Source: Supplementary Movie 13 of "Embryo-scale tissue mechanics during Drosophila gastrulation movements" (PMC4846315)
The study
The authors film whole living Drosophila embryos by multiview light-sheet microscopy (MuVi-SPIM) during early gastrulation, when ventral tissue (the future mesoderm) is internalized. They ask how cells elsewhere in the embryo behave and take part, also using mutants and laser immobilization of tissue.

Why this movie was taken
It shows an unmanipulated wild-type embryo that the caption calls abnormal; its companion movie shows another wild-type embryo. Cell outlines are bright, most likely the membrane marker Gap43::mCherry used for such imaging. The views are probably cut from an unrolled cylindrical projection of the embryo surface. Three stacked panels: left lateral (LL, top), ventral (V, middle) and right lateral (bottom, label apparently LR). The anterior-posterior axis appears to run horizontally; ventral then lies towards the middle panel. Blue, cyan, green and red marks and lines appear to be tracks of individual lateral cells. The caption mentions a predicted midline position; the orange and dashed white lines in V probably relate to it, but are not explained. Data sets were typically 15–20 s apart; no clock or scale bar is visible.

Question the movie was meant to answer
How do cells on the two lateral sides move while ventral tissue is internalized, and how does this relate to the position of the ventral midline?

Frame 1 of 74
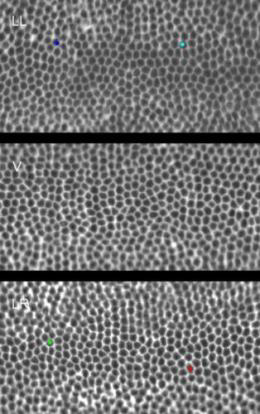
The embryo is a single epithelial sheet wrapped around a yolk core, at or near the end of cellularization and not yet visibly folding. Membrane outlines, probably Gap43::mCherry, show small, rounded-to-hexagonal cells of similar apical size on the ventral side and both flanks, with no furrow and no stretched rows.

The cells look alike, but from other work their fates already differ. Ventral cells express Twist and Snail, which act through Fog signalling and Rho to drive pulses of apical actomyosin. Adherens junctions link these contractile networks, so the ventral cells constrict together, the sheet buckles inward and the mesoderm is internalized. Lateral cells constrict little; they are known to shift ventrally and, nearest the mesoderm, to stretch, while dorsal cells later widen. The surface must therefore be resupplied from the sides as the ventral cells leave it.

Here the ventral cells show no clear band of constriction, so that contraction has either not begun or is too weak to reshape apices. The tracked cells, two per flank, give starting positions. If both flanks yield equally, they should converge symmetrically on the ventral midline; unequal movement would shift where the furrow closes, possibly the abnormality the caption means.

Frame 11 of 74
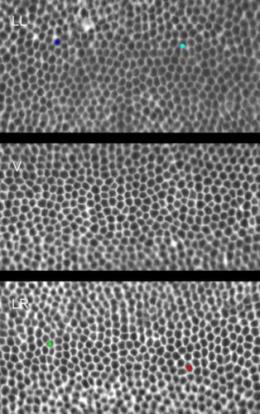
The epithelium is still holding its shape: the four tracked lateral cells stay within about half a cell diameter of where they began and show no shared drift toward the ventral side, so neither flank is yet giving up tissue. If each frame is one time point, this quiet phase lasts roughly 2.5–3 minutes.

The cells keep their neighbours, and their outlines become crisper and more even, most clearly on the right flank. This may reflect membranes straightening and junctions maturing as cellularization finishes, though a small shift in the depth sampled would look similar. Mid-ventral apices look slightly more uneven in size, but no continuous band has narrowed. That would fit the first, uncoordinated actomyosin pulses, known in other embryos to precede sustained constriction, but it is too slight to count as onset here. Without net ventral shortening, nothing pulls visibly on the sides, and no left–right imbalance has emerged.

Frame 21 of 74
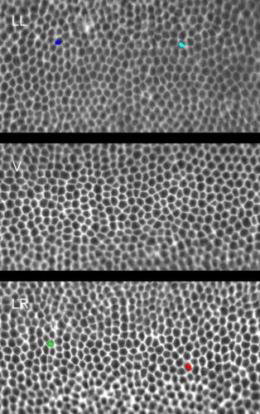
The epithelium remains mechanically quiet: ventral cells are not yet shortening their domain, and neither flank is feeding tissue toward the midline. All four tracked lateral cells move by only a small fraction of a cell diameter. The tiny shifts of one cell on each flank run the same way around the embryo rather than converging ventrally, so they look more like slight whole-embryo drift or tracking noise than a pull from the mesoderm.

Neighbours stay together, and the mid-ventral apices remain rounded to polygonal with no continuous narrowed band. Their slight unevenness has not built up, which weakens my earlier suggestion of early actomyosin pulses; ordinary packing variation explains it as well. Probably the cells are still completing cellularization, or ventral myosin and junctional coupling are not yet strong enough for collective constriction. If each frame is one time point, this phase now spans about 5–7 minutes, still without left–right asymmetry.

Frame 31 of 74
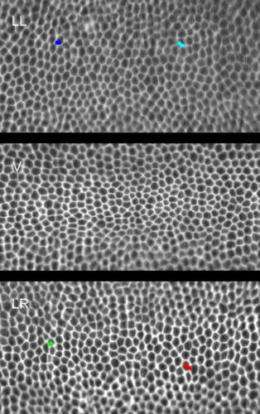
The ventral cells now begin to constrict together, ending the quiet phase. Over the second half of this interval, many mid-ventral apices become smaller and form a loose band along the anterior-posterior axis, while cells at the margins of the ventral view stay larger. The change builds up steadily, unlike the earlier unevenness, and probably reflects medioapical actomyosin pulling on junctions downstream of Twist, Snail and Fog.

Many constricting cells shorten more across the midline than along it, leaving apices slightly long in the anterior-posterior direction. In other embryos this anisotropy arises because tension along the long mesodermal strip resists shortening, so shrinkage occurs mainly across its narrow width.

The sheet has not visibly furrowed, and the four tracked lateral cells remain almost in place. Probably the small ventral shortening is still absorbed by slight stretching of nearby cells, before the pull reaches the flanks. No left–right imbalance is yet evident.

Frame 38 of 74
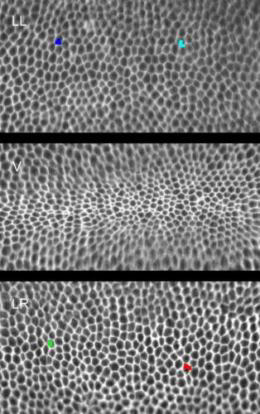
The ventral cells have moved from scattered shortening to strong collective constriction, and the tissue beside them now yields. Within about two minutes, if each frame is one time point, the loose mid-ventral band becomes a dense strip of small, bright-edged apices. Constriction is most advanced midway along the strip, and apices toward one end that were still large follow, so the mesoderm does not contract quite simultaneously. The strip also shortens along its length, by roughly a tenth, as both ends draw toward its middle, so resistance along the axis slows shortening there without preventing it.

Cells on both margins of the strip lengthen toward the midline, some slanting toward its most constricted stretch. They are probably stretched passively through adherens junctions as medioapical myosin pulls, because their own apices do not shrink. Their blurred outlines may also reflect the surface starting to tilt or flatten, but no furrow has opened.

The flanks do not yet feed this contraction. Tissue beside the strip moves ventrally by most of a cell diameter, whereas all four tracked lateral cells shift very slightly dorsally, by a third of a diameter or less. Stretching in between therefore absorbs the ventral shortening. Both margins stretch, so no clear left–right imbalance appears yet.

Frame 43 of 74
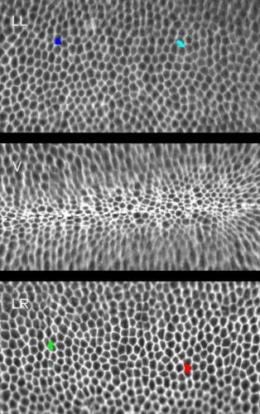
The mesoderm is tightening into a narrow contractile strip, with the fastest narrowing early in this interval. Its bright, crowded membranes fit apices shrinking under actomyosin tension, but no open furrow is visible; the dashed line along the strip is probably the predicted midline, not a cleft. Constriction is uneven: some apices stay round and fairly open among tightly closed neighbours, probably because cells differ in myosin activity or are held open by neighbours that contracted first.

Cells on both margins now stretch into long spindles pointing at the strip, and near one end they fan out around it. This suggests that pull from the contracting tissue also acts partly along the embryo axis there.

The strip runs slightly oblique and remains wider toward that end. The tracked left cells barely move, while the right cells shift by a fraction of a diameter, slightly away from the midline. Ventral shortening is therefore still met mainly by adjacent stretching rather than flank convergence, and that tiny difference could be drift.

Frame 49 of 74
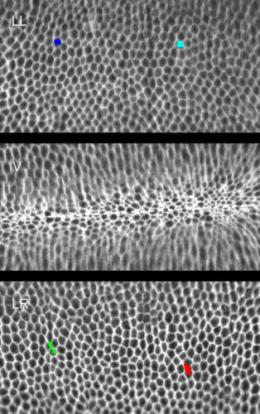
The mesoderm now keeps constricting mainly near the fan; elsewhere it begins to slide and give back some of its constriction. Apices at the fan end shrink further, but over much of the rest of the strip they stop shrinking and some widen. The wider apices may be weaker cells stretched by stronger neighbours. No continuous furrow is visible.

What narrowing there is has become lopsided. The strip's edge facing the left flank moves inward while the edge facing the right flank barely advances, and the strip's far end, away from the fan, shifts toward the right flank by about a third of a cell diameter. Left marginal cells are drawn into longer spindles.

The left flank has begun to move ventrally: both tracked left cells advance by about a third of a diameter, largely retracing a slight earlier dorsal drift. On the right, the far cell recedes dorsally by a similar amount while the one near the fan almost stops. At the far end, left flank, strip and right flank therefore all move the same way around the embryo, whereas near the fan they do not. A local twist or slippage of the sheet, or an off-balance ventral pull, could do this; rotation of the whole embryo fits less well.

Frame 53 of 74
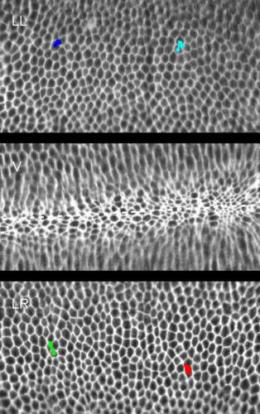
The mesoderm is shifting and stretching lengthwise more than it is closing. At the end of the strip away from the fan, the band of small apices slides slightly toward the right flank, trailed by elongated left-margin cells, while tight apices near the fan gather closer to its centre and slip toward the fan end. Because the far stretch drifts the opposite way along the axis, the strip between them is drawn out, and several apices away from the fan widen rather than shrink. Two stacked open apices near the right edge become more distinct. Contractility, or the load each cell bears, therefore probably remains uneven. No continuous furrow appears.

The left tracked cells keep edging ventrally, by about 0.4 cell diameter each, while the right cell near the fan is nearly still and its far partner slides slightly further away from the midline. Uniform rotation of the embryo or shell should carry both flanks together along the whole length, so this weakens that explanation, though it does not exclude uneven drift or a twist confined to the far end. More likely near the fan, the left flank is yielding to ventral pull before the right.

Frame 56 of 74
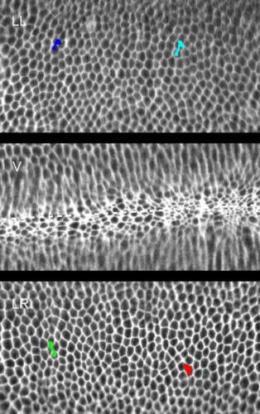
The left flank is now clearly giving up tissue to the ventral side while the right flank holds, so the asymmetry suggested in the last note strengthens. Both tracked left cells move ventrally in steady steps, by up to about half a cell diameter, and their neighbours move with them without separating. The sheet is therefore probably displaced as one coupled unit, pulled through its junctions rather than by cell migration. The right cells barely shift, which makes whole-embryo rotation a still weaker explanation.

The mesoderm itself shifts slightly toward the right flank instead of narrowing much, and many of its open apices persist. The left may be yielding more easily, or the contractile pull may lie off-centre; these cells alone cannot separate the two. Near the fan, constricted apices also slip along the axis toward that end, more than those farther away, suggesting slight local stretching lengthwise. The two stacked open apices narrow and lose clarity, perhaps through constriction or a change in depth. No continuous furrow is open.

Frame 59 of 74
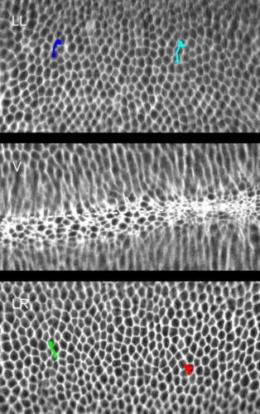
The mesoderm near the fan now closes into a dense band, while the rest of the strip lags. There, small apices crowd until their membranes merge into a narrow bright line. Those on its right-flank edge flatten into slits along the embryo axis. This is probably strong shortening across the midline, perhaps with the surface beginning to tilt inward. Tilting would also crowd membranes in this projection, so apparent narrowing may overstate constriction, and no open cleft is visible.

Away from the fan, many apices remain round and open, and some look wider. They may have weaker myosin activity or be stretched by stronger neighbours; the strip is still being drawn out lengthwise, with tissue near the fan slipping toward that end by about two thirds of a cell diameter. Internalization is thus out of step along the strip.

Both tracked left cells advance ventrally by a further half cell diameter or slightly more, with their neighbours intact. On the right the two cells diverge: the one near the fan turns ventrally by about a quarter of a diameter, retracing its earlier recession, while its far partner still creeps dorsally. The left flank is therefore supplying most of the tissue, but the right has begun to yield near the fan. Away from the fan, the strip still slips toward the right flank.

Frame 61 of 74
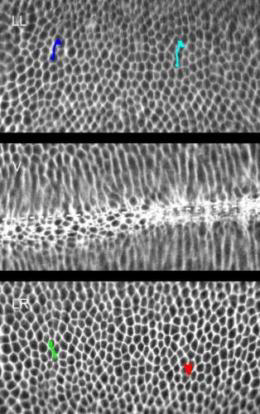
The mesoderm near the fan now appears to be starting to fold inward. Its bright band splits into two bright margins around a dimmer, blurred central zone, in which individual apices can no longer be followed. Most likely the constricted cells there are sinking below the sampled surface as the sheet bends, with the margins becoming the lips of a shallow furrow; the loss of detail partly reflects that change in depth. An open cleft is still not clear.

The closed zone also spreads along the strip by a few cells, taking in apices that were open at its boundary. Farther from the fan, open apices persist, so folding probably proceeds from where constriction is most advanced, with tension and junctional coupling helping to recruit adjacent cells.

Beside the fold near the fan, tissue on both sides now moves ventrally by about 0.4 cell diameter. The right tracked cell there advances by about 0.3, against 0.5 for the left cell opposite, so supply is becoming two-sided where folding begins. Away from the fan it remains one-sided: the left cell advances by about 0.4 diameter, while the far right cell and the strip's right edge still edge away from the midline.

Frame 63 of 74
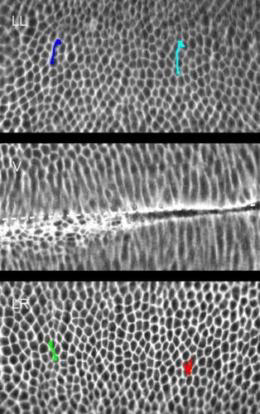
The mesoderm near the fan is now internalizing: a true furrow opens there and then lengthens away from the fan, until it spans about half the visible strip. If each frame is one time point, this takes only 30–40 seconds. The small apices have left the sampled surface, leaving a dark cleft between bright lips, which confirms the shallow folding inferred last time. Such rapid opening probably reflects buckling; in other embryos, once the mesoderm passes a transitional shape it folds on even without apical actomyosin, and the lateral ectoderm may help by compressing it (PMC8896829). Farther away, constricted and still-open apices remain at the surface, displaced toward the right flank from the probable midline line.

Both left tracked cells move ventrally faster, the one nearer the fan by about three quarters of a cell diameter. The right flank now answers near the fan: its tracked cell advances by about 0.6 diameter with its neighbours, and the flank there as a whole keeps pace with the left. Its far partner has only stopped receding. Supply is therefore two-sided where the furrow is open and still left-biased where it is not. These views cannot tell whether the flanks are pulled in or also push.

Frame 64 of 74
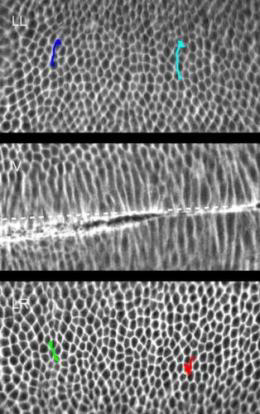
The furrow is now closing near the fan while its opening travels away from it, so the mesoderm internalizes as a wave along the embryo. Within one interval, probably 15–20 seconds, the cleft near the fan narrows to a bright seam as its lips meet, with stretched cells from both margins reaching it. The lips are probably drawn together as the mesoderm moves inward and pulls marginal cells through their junctions; in other embryos, mesectoderm meets at this seam.

Farther away, the open apices seen last time crowd, blur and sink between two bright margins, and the cleft extends into that stretch. The lagging cells were therefore delayed, not excluded from folding; neighbours bending beside them probably helped.

The seam lies close to the predicted midline near the fan, but the newer furrow runs on its right-flank side. Both left tracked cells keep advancing, again faster near the fan. There the right cell advances as fast as the left cell opposite, each by a little under half a cell diameter, while its far partner stays put after its long recession. Supply is thus balanced at the sealed stretch and left-biased only farther along, which matches where the furrow lies on or off the predicted midline.

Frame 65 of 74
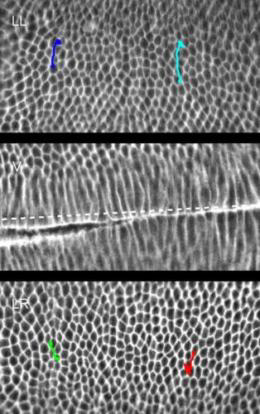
The mesoderm has now folded inward along the whole visible length, and the zipper-like closure follows close behind. Within one interval, probably 15–20 seconds, the lagging cells away from the fan, still a mottled strip of crowded apices, drop out of view and leave a dark cleft there. Behind it, the stretch that had been open seals into a bright seam.

Right-flank cells beside the newest cleft, many still small and roundish a moment ago, now appear as slanted spindles. They are probably stretched as the invaginating mesoderm pulls on their junctions, although tilting of the surface could exaggerate this.

Away from the fan, the left lip advances past the predicted midline while the right lip shifts slightly outward, so the furrow is displaced toward the right flank as it deepens. Both left tracked cells move ventrally by about a third to 0.4 of a cell diameter. The right cell near the fan moves at least as far, by about half, whereas its far partner barely turns from its earlier dorsal drift. One-sided supply from the left is therefore confined to the far end, where closure is off the midline, without showing which causes the other.

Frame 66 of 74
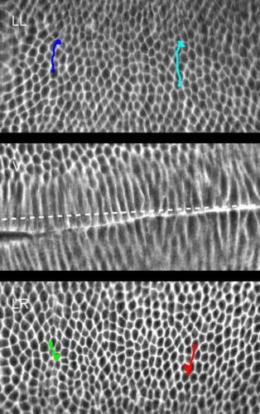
The zipper-like closure sweeps away from the fan, leaving only a short cleft at the far end. Within one interval, probably 15–20 seconds, the lips along most of the newly opened stretch meet in a thin seam, and spindle-shaped marginal cells from both flanks reach it. The right lip's thick bright rim also breaks up into individual stretched cells, probably as the last crowded apices sink and pull their neighbours to the edge.

The seam still lies on the right-flank side of the predicted midline, increasingly so away from the fan. Left-derived cells therefore lie across that line, so the offset is being sealed in rather than corrected.

Both tracked left cells and the right cell nearer the fan advance by about half a cell diameter. The far right cell now turns back: having receded dorsally by about one and a half diameters or slightly more since constriction set in, it moves ventrally by some 0.15 diameter, retracing its path. The reversal comes as folding reaches its own stretch, as the near-fan cell's return accompanied folding there, so each part of the right flank seems to yield when the mesoderm beside it goes in. Supply stays left-biased where the furrow is most displaced.

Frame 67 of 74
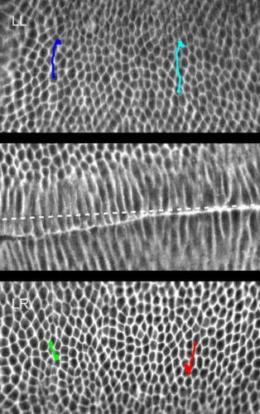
The mesoderm is now sealed beneath the surface along almost the whole visible length: the last cleft, away from the fan, collapses within one interval, probably 15–20 seconds, into a thin seam with only a faint dark remnant at its end. Spindle-shaped cells from both flanks meet there.

Sealing does not stop tissue flow. Both tracked left cells and the right cell near the fan advance by about half a cell diameter with their neighbours intact, and rounder left-flank cells follow the spindles ventrally. Probably the folded mesoderm is still moving inward and pulling the sheet through its junctions, or stretched cells are recoiling; a push from the flanks could add to this, since lateral ectoderm shows signs of compression around this stage in other embryos (PMC9081377).

The far right cell also moves ventrally, by about 0.2 diameter, so every tracked cell is now converging. It is only undoing its earlier dorsal displacement, and still lies more than a diameter dorsal of where it began. The seam stays nearly two cell diameters to the right-flank side of the predicted midline at the far end, so this late right-sided flow has not corrected the offset.

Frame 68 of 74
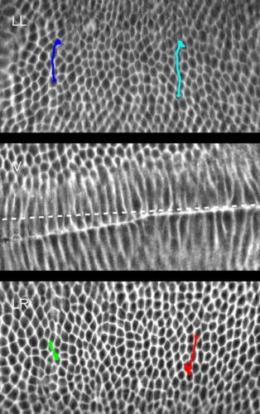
The mesoderm is now sealed along the whole visible length: the faint remnant of cleft at the far end has all but closed, and spindle-shaped cells from both flanks line the seam. The lateral sheet nevertheless keeps flowing ventrally. Both tracked left cells advance by a little under half a cell diameter, and the right cell nearer the fan by about half, its neighbours moving with it and staying in contact. Near the fan the two flanks therefore yield at similar rates, although the left keeps its larger accumulated displacement.

The seam itself hardly moves, so tissue arriving from both sides must be taken up by shortening spindles, by further cells slipping inward, or both; these views cannot separate them. The tracked cells move mainly toward the midline. The right cell near the fan drifts slightly toward that end too, which is too little to show that germband extension has begun.

Away from the fan, the tracked right cell also moves ventrally, but by only about a quarter of a diameter, half the pace of its left counterpart. The right flank is therefore shearing along its length rather than standing still at that end. The seam remains about two diameters off the predicted midline, so the offset persists.

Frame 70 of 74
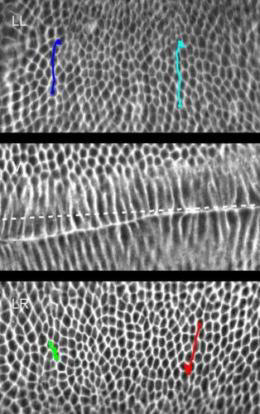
The sealed sheet keeps moving ventrally without slowing: both tracked left cells and the right cell nearer the fan each advance by about one cell diameter over two intervals, probably 30–40 seconds, with neighbours in contact. The seam stays in place and thins, losing its last dark remnant. Left-flank spindles shorten while rounder cells follow toward the seam, so part of the inflow is absorbed as stretched cells relax. The spindle shortening looks smaller than the tracked advance, so some cells may also still be slipping inward, drawn by the deepening mesoderm.

The far right cell advances too, by about half a diameter, and continues to undo its earlier dorsal displacement. The right flank must therefore shear between its two tracked cells, one moving twice as fast as the other; slanted cells there fit this. That flank does not move as one rigid sheet, and the seam keeps its far-end offset.

The right cell near the fan also drifts toward that end by about a quarter of a diameter, so its path slants. This could be an oblique pull or an early trace of germband extension; one track cannot decide.

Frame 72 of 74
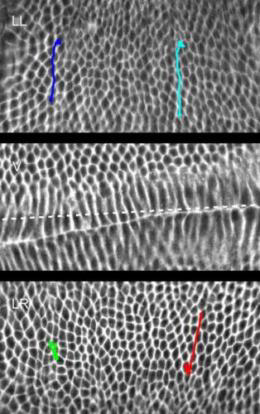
The sealed epithelium is still being drawn ventrally, and the right flank near the fan now visibly resupplies the surface much as the left does. The tracked right cell there advances by nearly one cell diameter over two intervals, and the left cells by roughly two thirds to four fifths. Near the fan, rounder right-flank cells begin to appear behind the spindles, as rounder left cells did earlier. Neighbours stay in contact, so the flow still looks like a coupled sheet pulled by the deepening mesoderm, helped by spindle relaxation and perhaps by compression from the flanks, rather than individual migration.

Away from the fan the right tracked cell moves ventrally as well, by somewhat more than half a diameter, and is now back close to where it started. Its lag behind the left cell opposite is narrowing, so shear along the right flank persists but the far end is no longer much slower. Even so, the seam there creeps slightly farther toward the right flank, while near the fan it stays on the predicted midline. The late right-sided flow therefore does not pull the seam back: the offset was set before and during folding, and nothing in this interval corrects it.

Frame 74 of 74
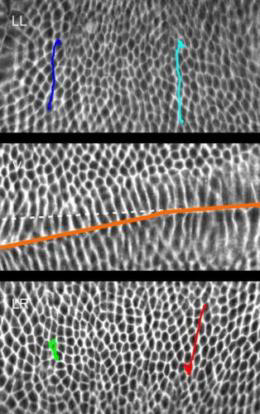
The sealed epithelium is still flowing ventrally when the movie ends, but slightly more slowly: both tracked left cells and the right cell near the fan each advance by about 0.6–0.7 cell diameter over two intervals, with neighbours together. The far right cell advances by almost half a diameter. The right flank also spreads along the axis, cells near the fan drifting toward that end and far-end cells the other way, which may be early axis extension or the result of uneven pull.

The newly drawn solid line follows the seam and appears to mark where the furrow closed. It lies on the predicted midline near the fan, then veers to nearly three cell diameters toward the right flank at the far end. The finished tracks match this. Near the fan the left and right cells travelled seven to eight and six to seven diameters. At the far end the left cell travelled about seven, but the right cell first receded by one and a half or more and then returned, ending only about half a diameter ventral of its start.

The far-end left cell did not travel farther to compensate, so total flank convergence there was about half that near the fan, yet the mesoderm still went in. Whether right-side resistance, a twist or an off-centre contractile domain caused the imbalance remains unresolved.

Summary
The mesoderm folds because its apices contract together, probably by actomyosin, while junctions pass the pull to more passive neighbours. Times assume 15–20 s per frame. The sheet stayed quiet for about 5–7 min (through frame 21). Ventral constriction was visible by about 8–10 min (frame 31), and by 11–14 min (frame 43) marginal cells had stretched into spindles. Away from the fan, apices then stopped shrinking and partly widened (frames 43–61). Folding began near the fan at about 15–20 min (frame 61), then opened and sealed along the strip within about two minutes (frames 62–67). Flanks kept flowing until the end (about 18–24 min), slowing slightly.

The flanks did not move together. The left flank began moving ventrally between frames 43 and 49. The right flank first receded dorsally; near the fan it turned ventral from about frame 53 and matched the left once the furrow opened (frame 63). Its far end receded until about frame 63, by one and a half cell diameters or slightly more, and then returned (frames 65–74).

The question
The movie answers largely, for one embryo. Flanks stayed almost still or receded slightly while the mesoderm first constricted (frames 31–43), then supplied tissue unequally. Both left cells finally travelled roughly seven to eight diameters ventrally. The right cell near the fan travelled six to seven, almost all after furrowing began; its far-end partner gained only about half a diameter net. The furrow followed this pattern: it closed on the predicted midline near the fan, where both flanks converged, but two to three diameters toward the right flank at the far end (frames 66, 74). Half the left–right difference in travel falls from about three diameters at the far end to under one near the fan, much as the offset does. In the companion wild-type embryo, one tracked cell per side shows a symmetric course: both recede by about one cell, then both move ventrally, and the seam closes on the predicted line. Four cells in one embryo show this association, not its cause, and the line meanings are inferred.

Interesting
1. The far end may twist before folding: between frames 43 and 61, left tissue, mesoderm and right tissue there all move the same way around the embryo, by about one to two diameters, while the right cell near the fan ends up slightly ventral. This could be torsion of the epithelium, uneven slippage within the shell, or a normal dorsal recession prolonged on one side. Moderately confident. Test: track the full circumference, including dorsal cells, against beads fixed to the vitelline membrane.

2. Folding spreads from the fan end, although constriction was not earliest there, and lagging open apices fold later (frames 61–66). Each part of the right flank turns ventral about when the mesoderm beside it folds. Mechanical recruitment or graded myosin timing could explain the wave; compression from lateral ectoderm, proposed from other embryos (PMC9081377, PMC8896829), could help. Confident of the order, unsure of the cause. Test: image myosin with membranes, and laser-immobilize a stretch ahead of the wave.

3. The strip shortens along its length by roughly a sixth while it constricts (frames 31–43), then is drawn out again by a similar amount (frames 43–61), as apices away from the fan widen. Stronger contraction at the fan end may stretch weaker cells, or tissue beyond the fan may pull. Moderately confident of the motion; apical areas in the crowded strip are less certain. Test: measure medioapical myosin per cell along the strip, and cut across it near the fan to see whether the far apices shrink again.

